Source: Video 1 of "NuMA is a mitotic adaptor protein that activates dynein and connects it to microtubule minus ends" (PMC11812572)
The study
The authors use purified proteins and TIRF microscopy, with no cells, to examine how human NuMA, a large protein needed for spindle pole organization, interacts with microtubules and with the motor dynein.

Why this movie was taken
It tests NuMA on microtubules that have already grown dynamic extensions. Short GMPCPP-stabilized seeds (bright magenta, Atto647N) are fixed to the glass; dynamic microtubules grow from them in 10 µM Atto647N-labelled porcine brain tubulin (dim magenta). After about 10 min of imaging, marked by white frames, fresh 10 µM tubulin is flowed in together with 20 nM full-length human NuMA tagged with mScarlet (green). Before NuMA is added, the two ends of a microtubule can be told apart by growth speed: plus ends grow faster, minus ends slower. Single panel, imaged at 30°C. The printed clock runs from 0 to 27 min over about 82 frames, roughly 20 s per frame on average (our estimate). Scale bar 5 µm.

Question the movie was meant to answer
Where, if anywhere, does NuMA bind on dynamic microtubules, and does it change the behaviour of either end?

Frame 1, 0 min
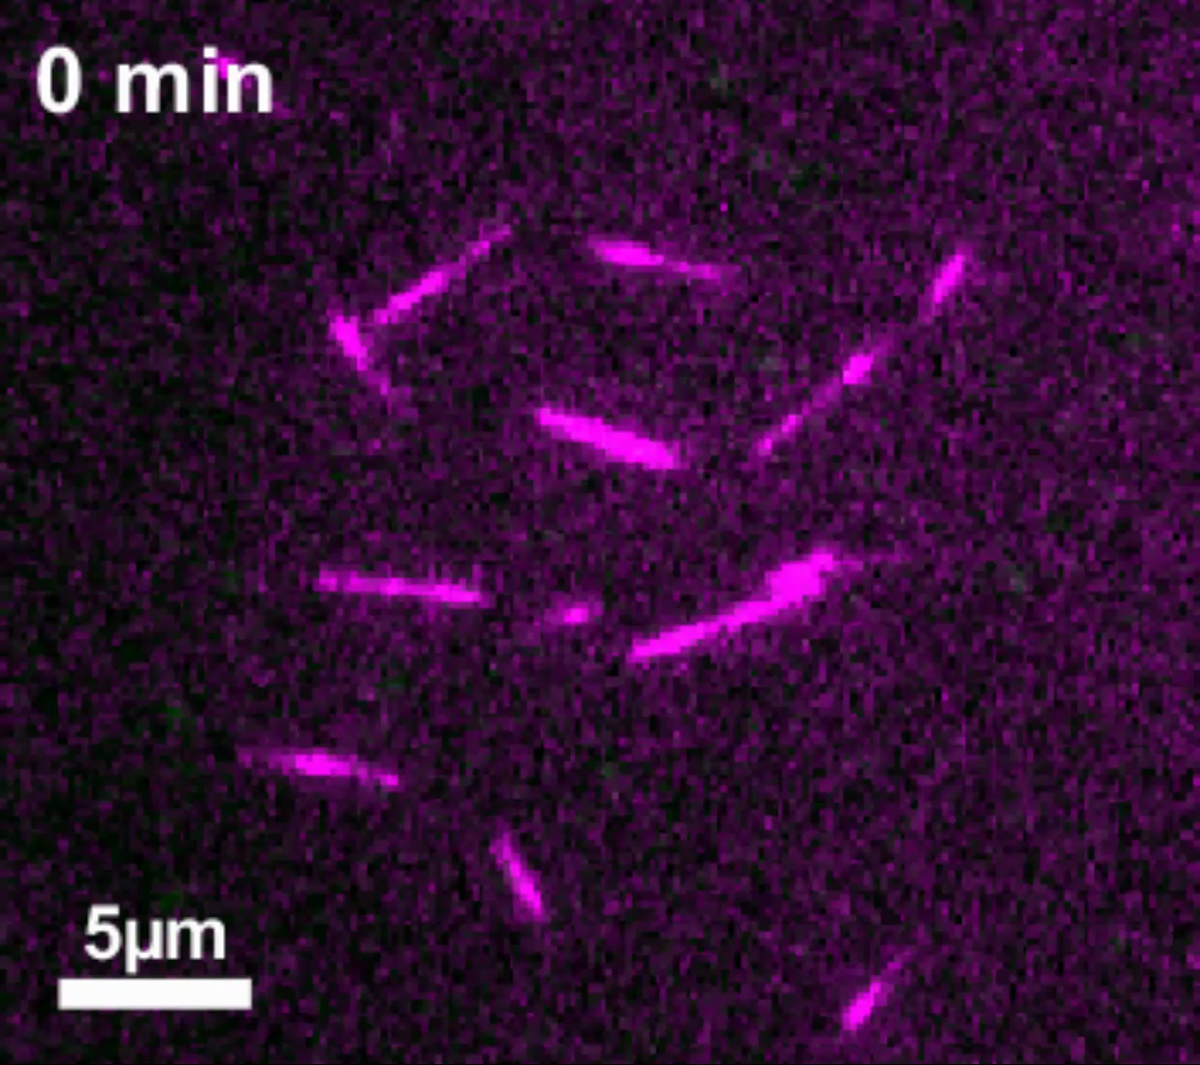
Purified tubulin is assembling here with no cell around it. GMPCPP, a GTP analogue that hydrolyses very slowly, keeps the short seeds from depolymerizing, so they serve as fixed templates. GTP-tubulin adds to both of their ends, and as the lattice hydrolyses GTP each extension stays stable only while it keeps a GTP-rich cap; losing the cap triggers catastrophe and rapid shrinkage back toward the seed. The plus end, exposing β-tubulin, grows faster than the minus end, exposing α-tubulin. In cells, NuMA helps gather minus ends at spindle poles together with dynein. With no dynein listed in this assay, the coming flow-in asks what NuMA itself does on the lattice or at either end.

At the start, polymerization is already under way: several densely labelled seeds carry thinner, dimmer extensions, such as the one running off the uppermost seed, while free labelled tubulin gives the surrounding haze. Other seeds, including the thick central one, show little clear extension. The broadest, brightest segment probably holds overlapping seeds or microtubules. Longer extensions are plausibly plus ends, but one frame gives no growth speeds, so polarity remains unassigned. NuMA has not been added, and no mScarlet signal is concentrated on any microtubule, which makes this the baseline.

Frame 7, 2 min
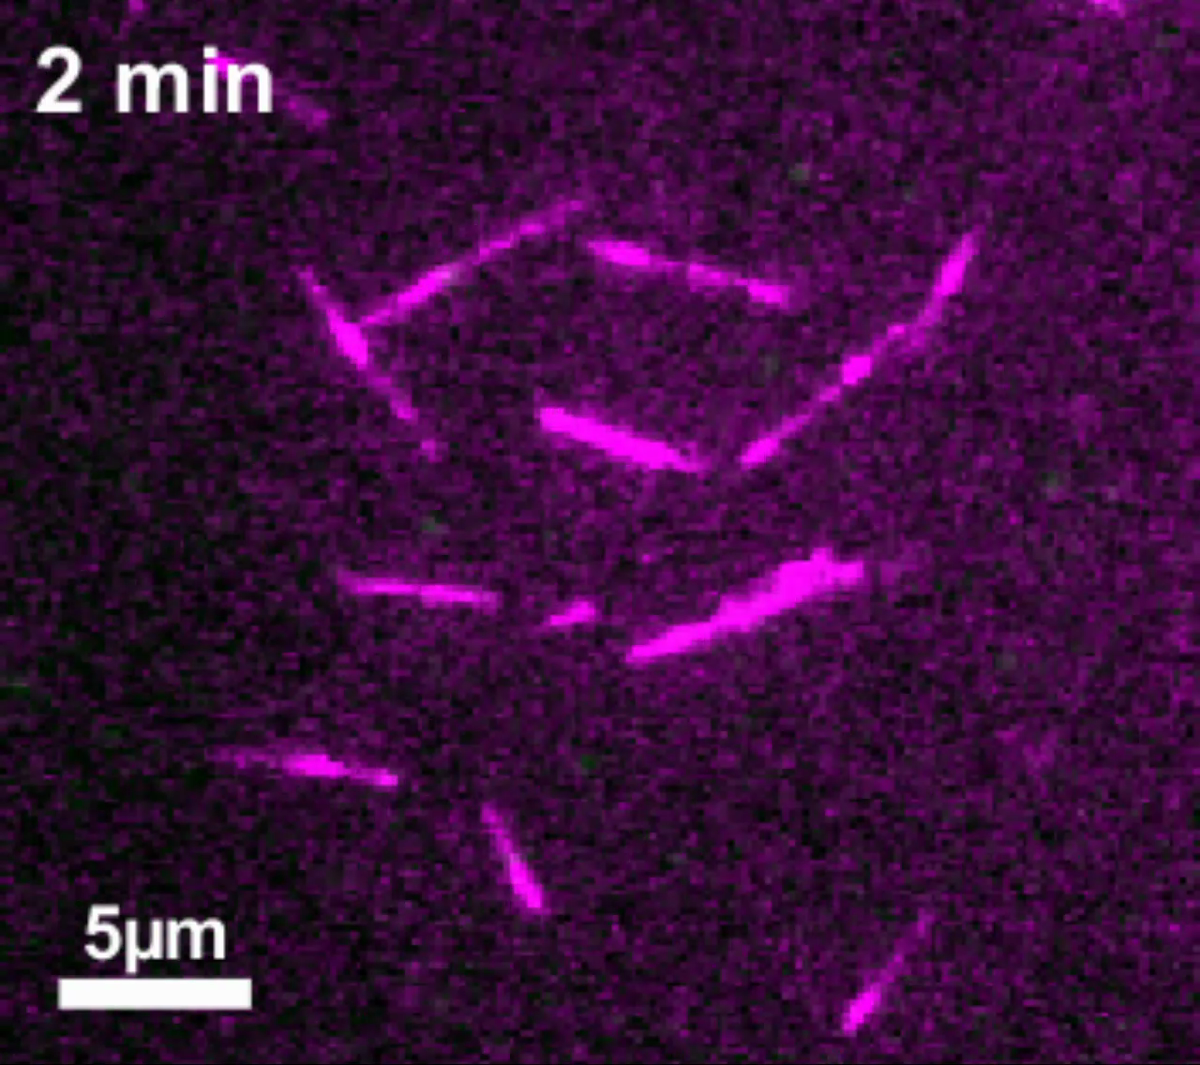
Tubulin addition now outpaces loss at most extensions, while individual ends still switch between growth and collapse, as expected of GTP-capped microtubules without NuMA. The two uppermost microtubules each gain about 2 µm from one end while the opposite end barely moves. The steep microtubule beside them lengthens from both ends, by roughly 2 µm and just over 1 µm. The fast ends, near 1 µm/min, are good plus-end candidates, though two minutes is too short to assign polarity firmly.

The horizontal microtubule at mid-left shows the other phase: its left extension loses over 1 µm within about 20 s, then stalls near the seed and slowly regrows. The abrupt retreat fits cap loss and catastrophe, with the GMPCPP lattice probably halting depolymerization. A thin extension from the thick bundle also grows, then largely disappears by the end, probably another catastrophe, although its tip could have swung out of the TIRF layer. The thick central seed now bears a short extension. Without NuMA, no mScarlet accumulates anywhere.

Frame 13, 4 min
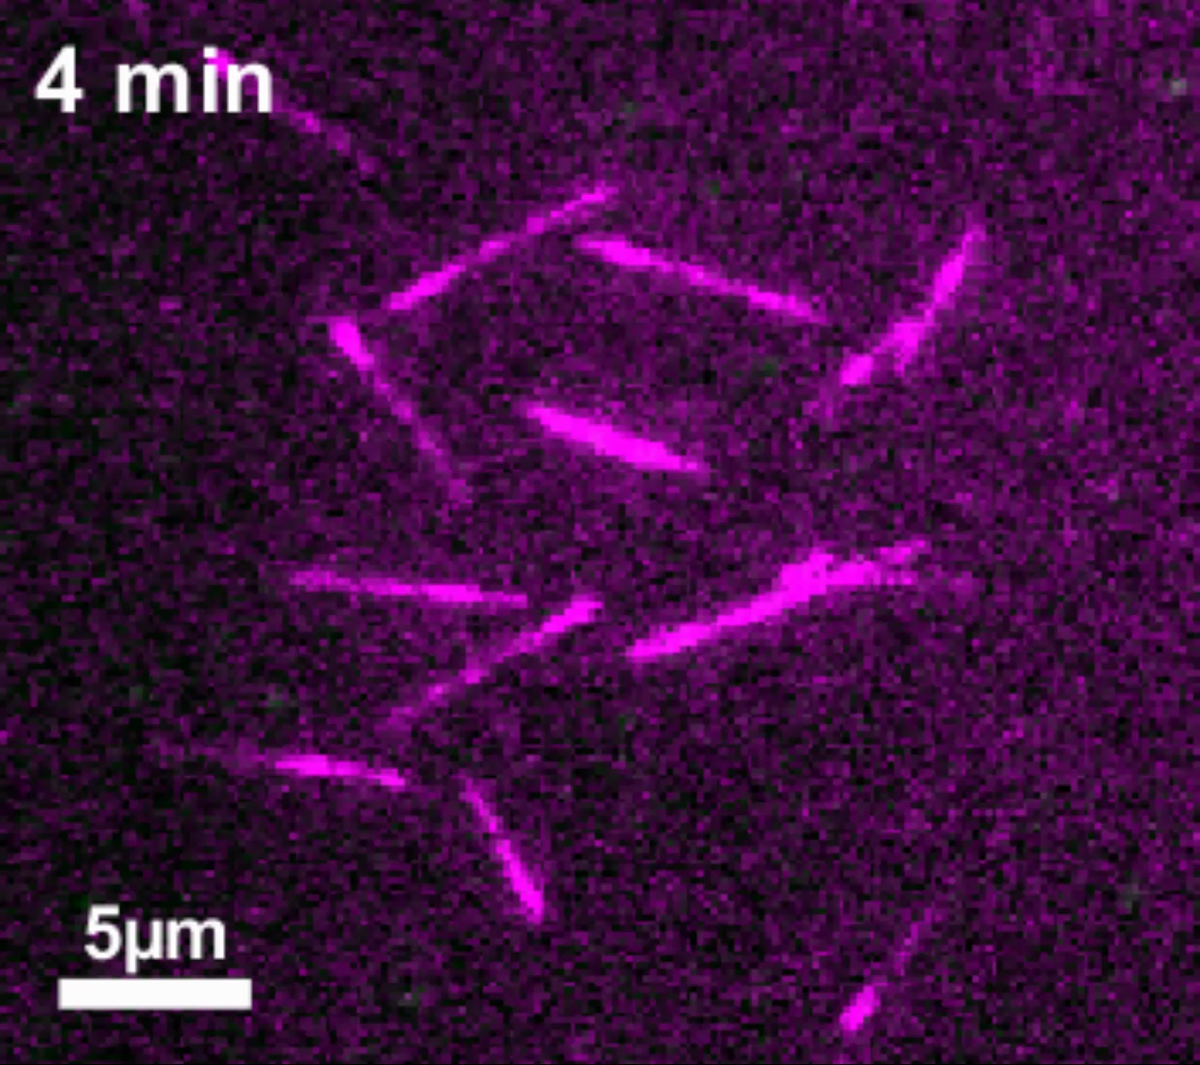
The two ends of each microtubule keep switching phase independently, as GTP-capped polymers do without NuMA. Two extensions undergo catastrophe late in this interval. The long one reaching from the right-hand seed toward the central seed loses about 2.5-3.5 µm within roughly one frame, or some 7-10 µm/min, which is far faster than growth. The steep left microtubule loses its shorter upper extension back to the seed, yet its opposite end gains over 1 µm, so that longer end is a stronger plus-end candidate.

Elsewhere addition prevails. The mid-left microtubule continues its regrowth by over 1 µm, and the bundle sends out two diverging extensions, supporting the idea that it contains several microtubules.

The roughly 6 µm filament below the mid-left microtubule appears within about one frame, too fast for polymerization at these rates. It probably swung down into the TIRF layer, pivoting on its attached seed, or landed from solution. No mScarlet accumulates, so this remains baseline.

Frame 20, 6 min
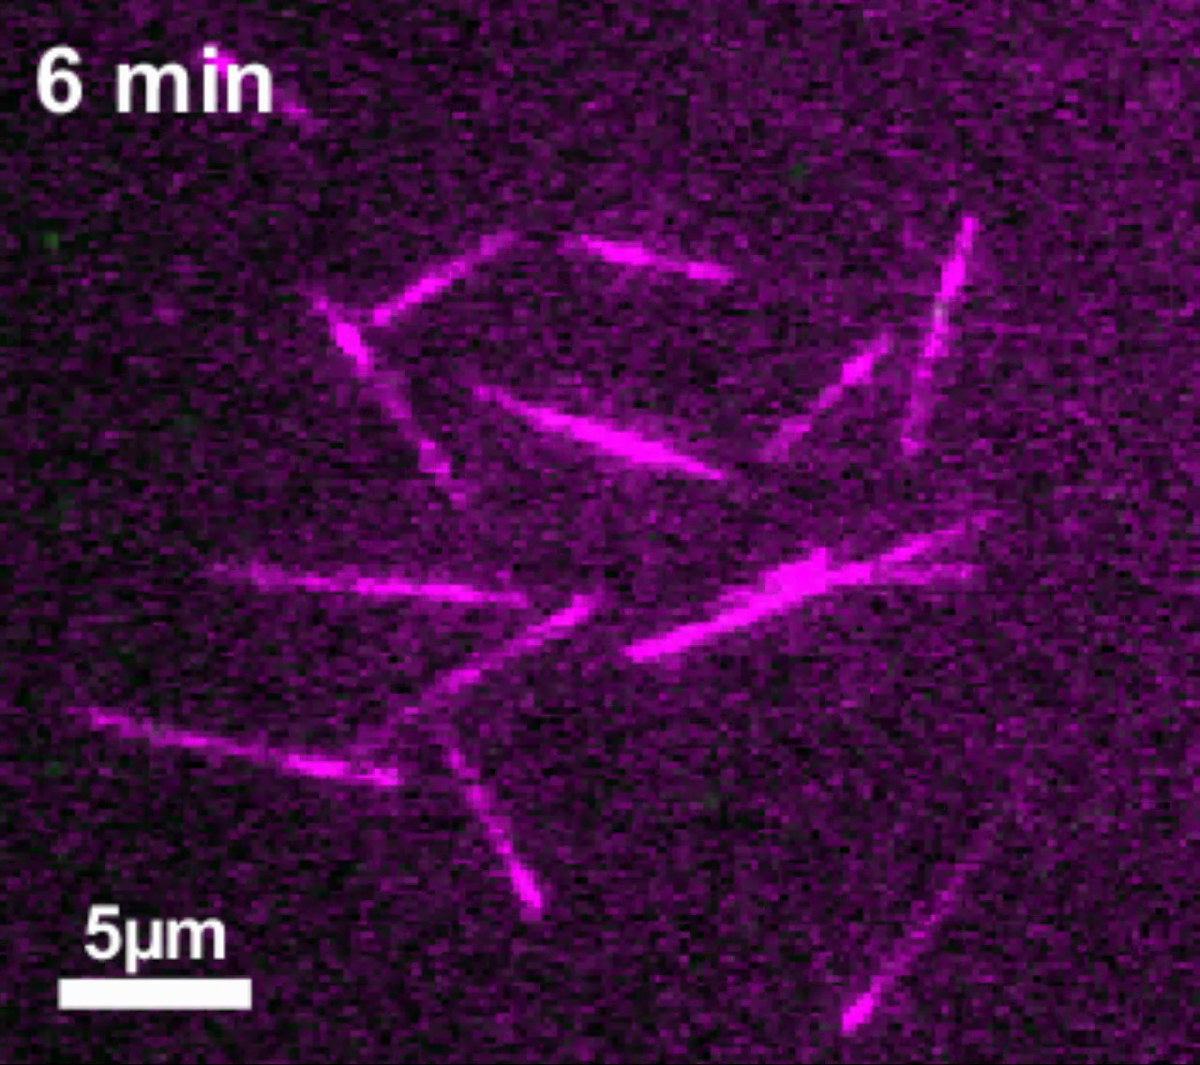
Without NuMA, GTP-capped ends continue to grow and collapse independently. The two uppermost microtubules hold their long extensions for most of the interval, then both undergo catastrophe near its end, each losing about 3-4 µm. The left one loses most of this within roughly one frame (about 9 µm/min), again far faster than growth.

Elsewhere assembly prevails. The two leftmost horizontal microtubules gain about 2 µm from their left ends, near 1 µm/min. The central seed now extends from both ends, about 1 µm on the left and half that on the right, consistent with a plus end on the left. The steep left microtubule slowly regrows its upper extension.

The two right-hand microtubules, each with its own seed, touch and part as they pivot. The flatter bundle branch, several micrometres long, vanishes within one frame, stays missing for about 80 s, then returns at nearly full length in one frame. Growth at these rates could replace only about 1 µm in that time, so its tip probably swung out of the TIRF layer or alongside its neighbour. Likewise, the lower-right extension's late 2-3 µm jump is probably partly a tip settling. No mScarlet accumulates.

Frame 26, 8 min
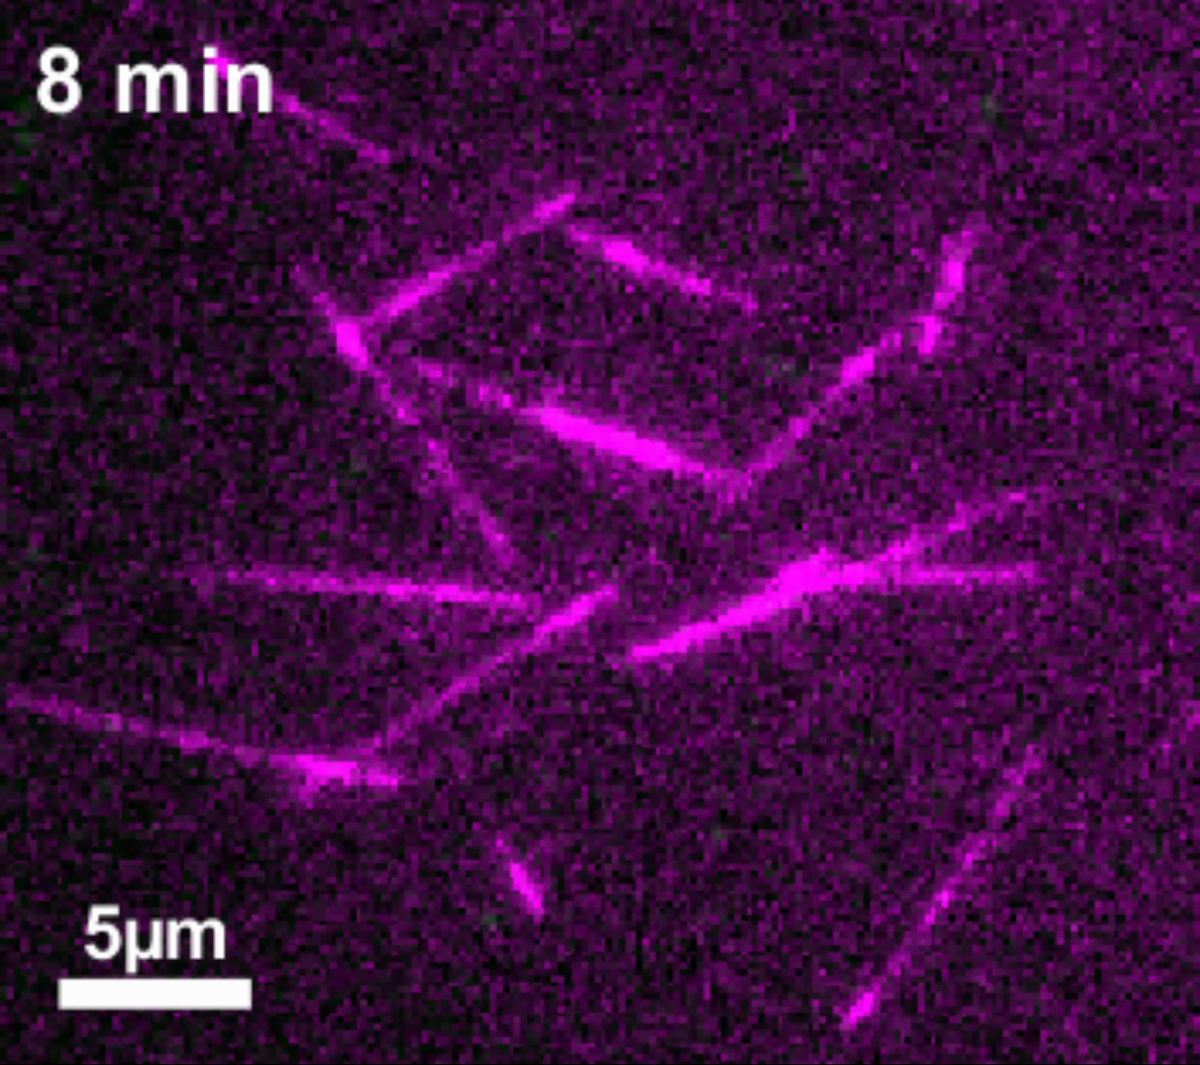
Growth from the fixed seeds again prevails, punctuated by two catastrophes. The steep right-hand microtubule loses about 3 µm of its lower extension in roughly 40 s, and the short steep one at lower left loses over 2 µm, most of it within one frame. Both then stop and begin modest regrowth, consistent with a GMPCPP lattice halting depolymerization and templating new assembly.

Reproducible end asymmetry strengthens the polarity calls. The central seed gains about 1.7 µm on its left but only 0.5 µm on its right, and the steep left microtubule gains about 2 µm below versus 0.7 µm above, so the faster ends are probably plus ends. The lower-left horizontal microtubule still extends leftward near 1 µm/min, and both bundle branches lengthen.

The lower-right extension vanishes and returns by about 3 µm between frames, too fast for polymerization, so its tip is probably swinging through the TIRF layer. No mScarlet accumulates on any microtubule.

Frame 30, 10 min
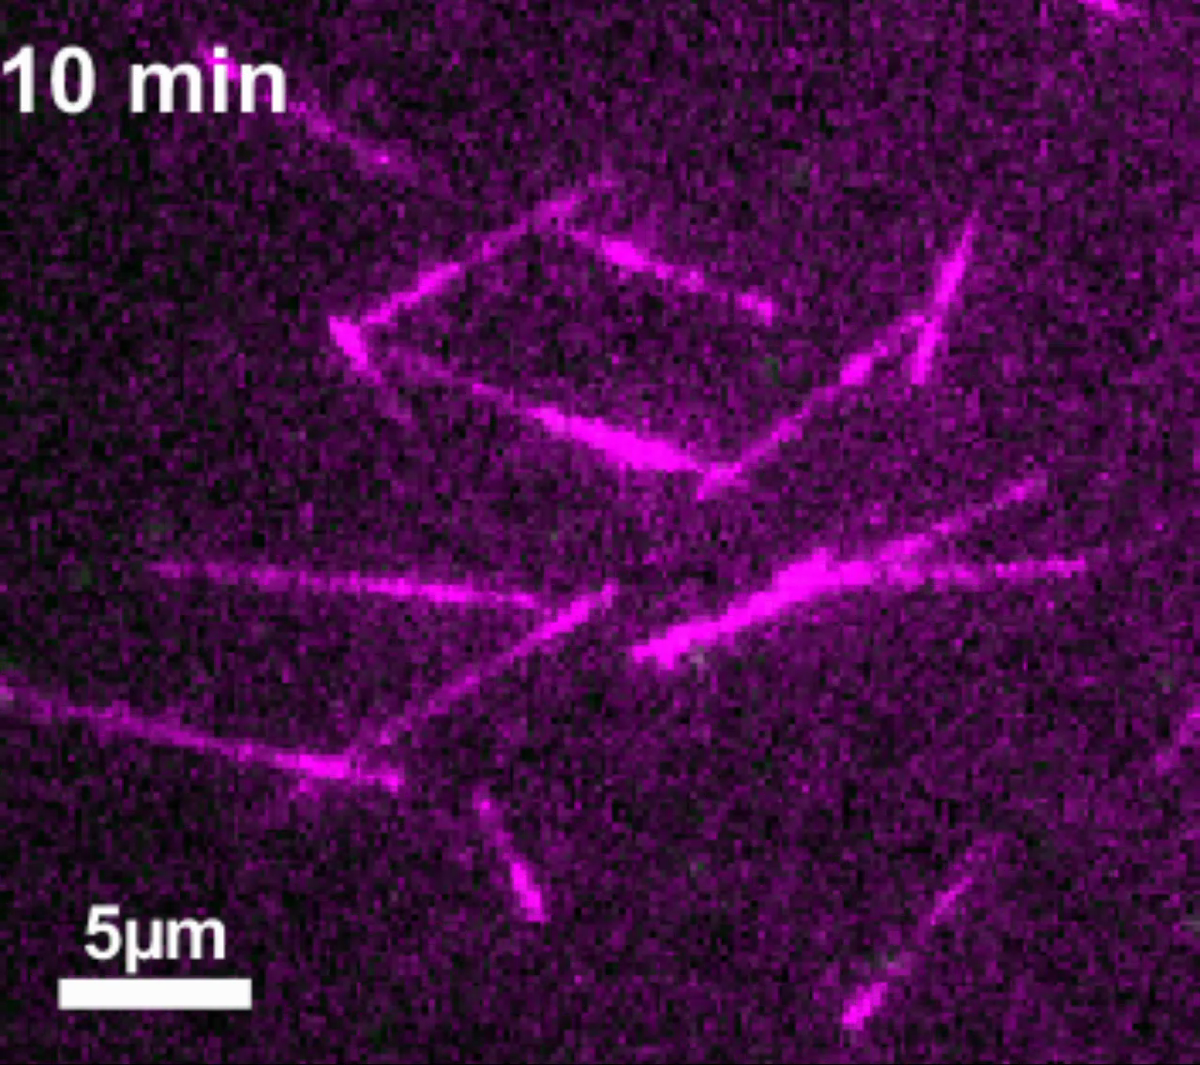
GTP-cap loss now hits both ends of the steep left microtubule. Its probable plus end grows about 1 µm further, then collapses by some 5 µm over roughly two frames, leaving a short, faint stub. Over the same period its slower upper extension disappears back to the seed. The ends normally fail independently, so the near coincidence is probably chance, but it shows that the slower-growing end also undergoes catastrophe without NuMA.

Elsewhere tubulin addition prevails. The mid-left microtubule, the lower bundle branch and the upper-left microtubule each extend by a little over 1 µm. The short lower-left microtubule regrows by a similar amount, consistent with its seed having survived and templated new assembly.

The lower-right extension shortens by over 2 µm in the last frame. This could be catastrophe, but its fading and earlier swings make departure from the TIRF layer equally plausible. No mScarlet concentrates on any lattice or end, so the baseline still holds.

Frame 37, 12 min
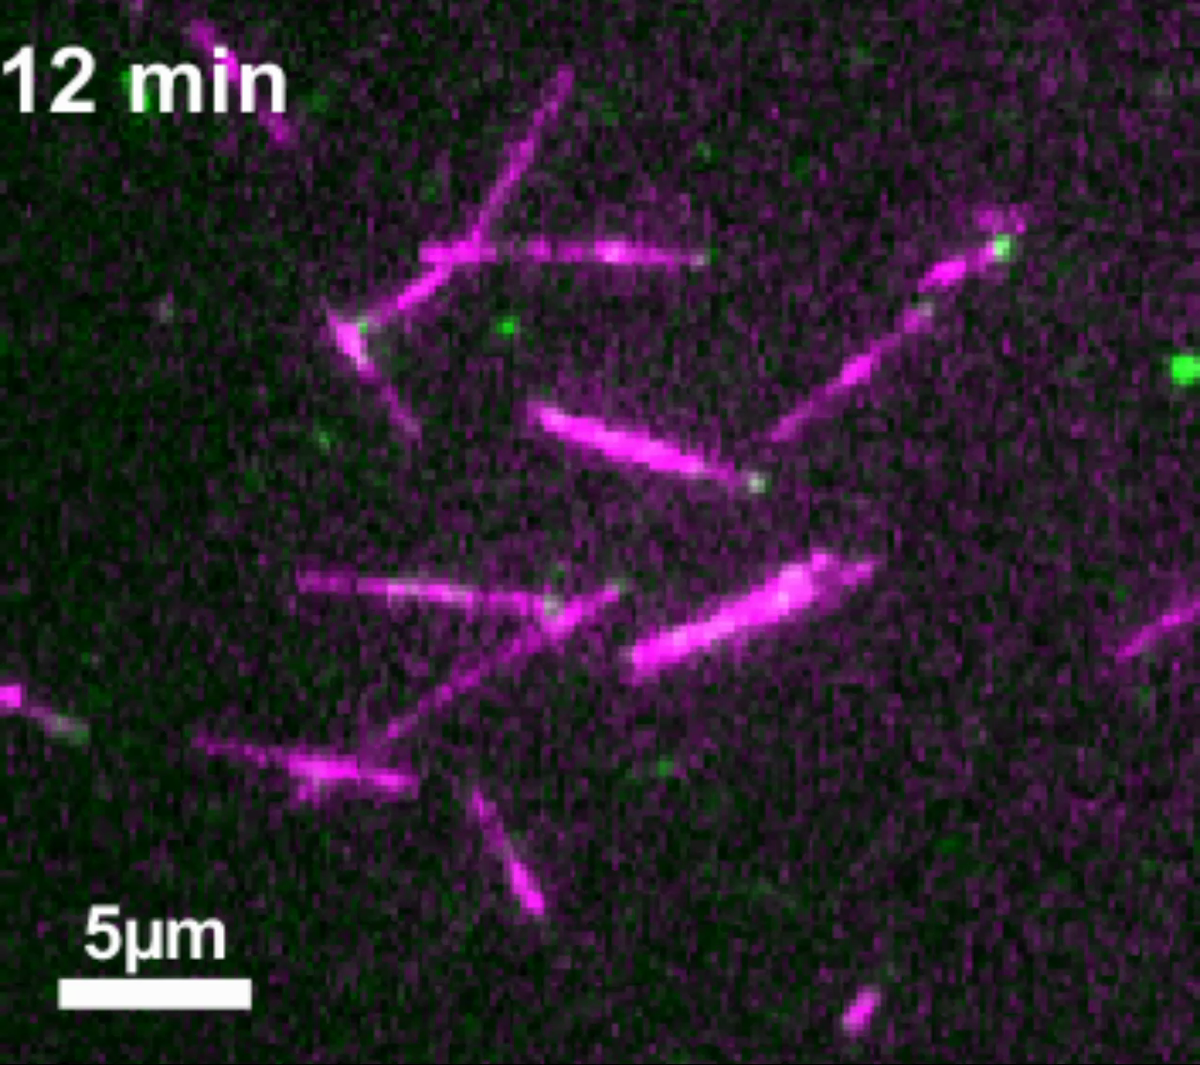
Full-length NuMA has arrived and is collecting mainly as small foci at one end of individual microtubules. The ends it marks are largely the slower ones identified earlier: the right ends of the central and mid-left microtubules, the upper ends of the two right-hand ones and, faintly, the lower end of the upper-left one. This points to minus-end recognition without dynein, probably through structure exposed at that end, although a few foci do not prove it. The upper horizontal microtubule carries a faint focus on its right, formerly its faster-growing side. Its long extension now reaches about 5 µm to the left, too far for that side to have grown in two minutes, so it probably swung half a turn about its anchored seed and shows its slower end on the right. Weaker NuMA signal lies along the mid-left seed and parts of the bundle, so some lattice binding is also likely. The isolated bright spots are probably NuMA adsorbed to the glass or aggregated.

Several probable plus-end extensions have meanwhile shortened by about 4-5 µm or more, including those of the central seed, the mid-left, lower-left and lower-right microtubules and the bundle. The loss spans the solution exchange, and several filaments have pivoted, so a brief tubulin or temperature disturbance could have triggered catastrophes. It cannot yet be attributed to NuMA, nor can any effect on minus-end growth be judged.

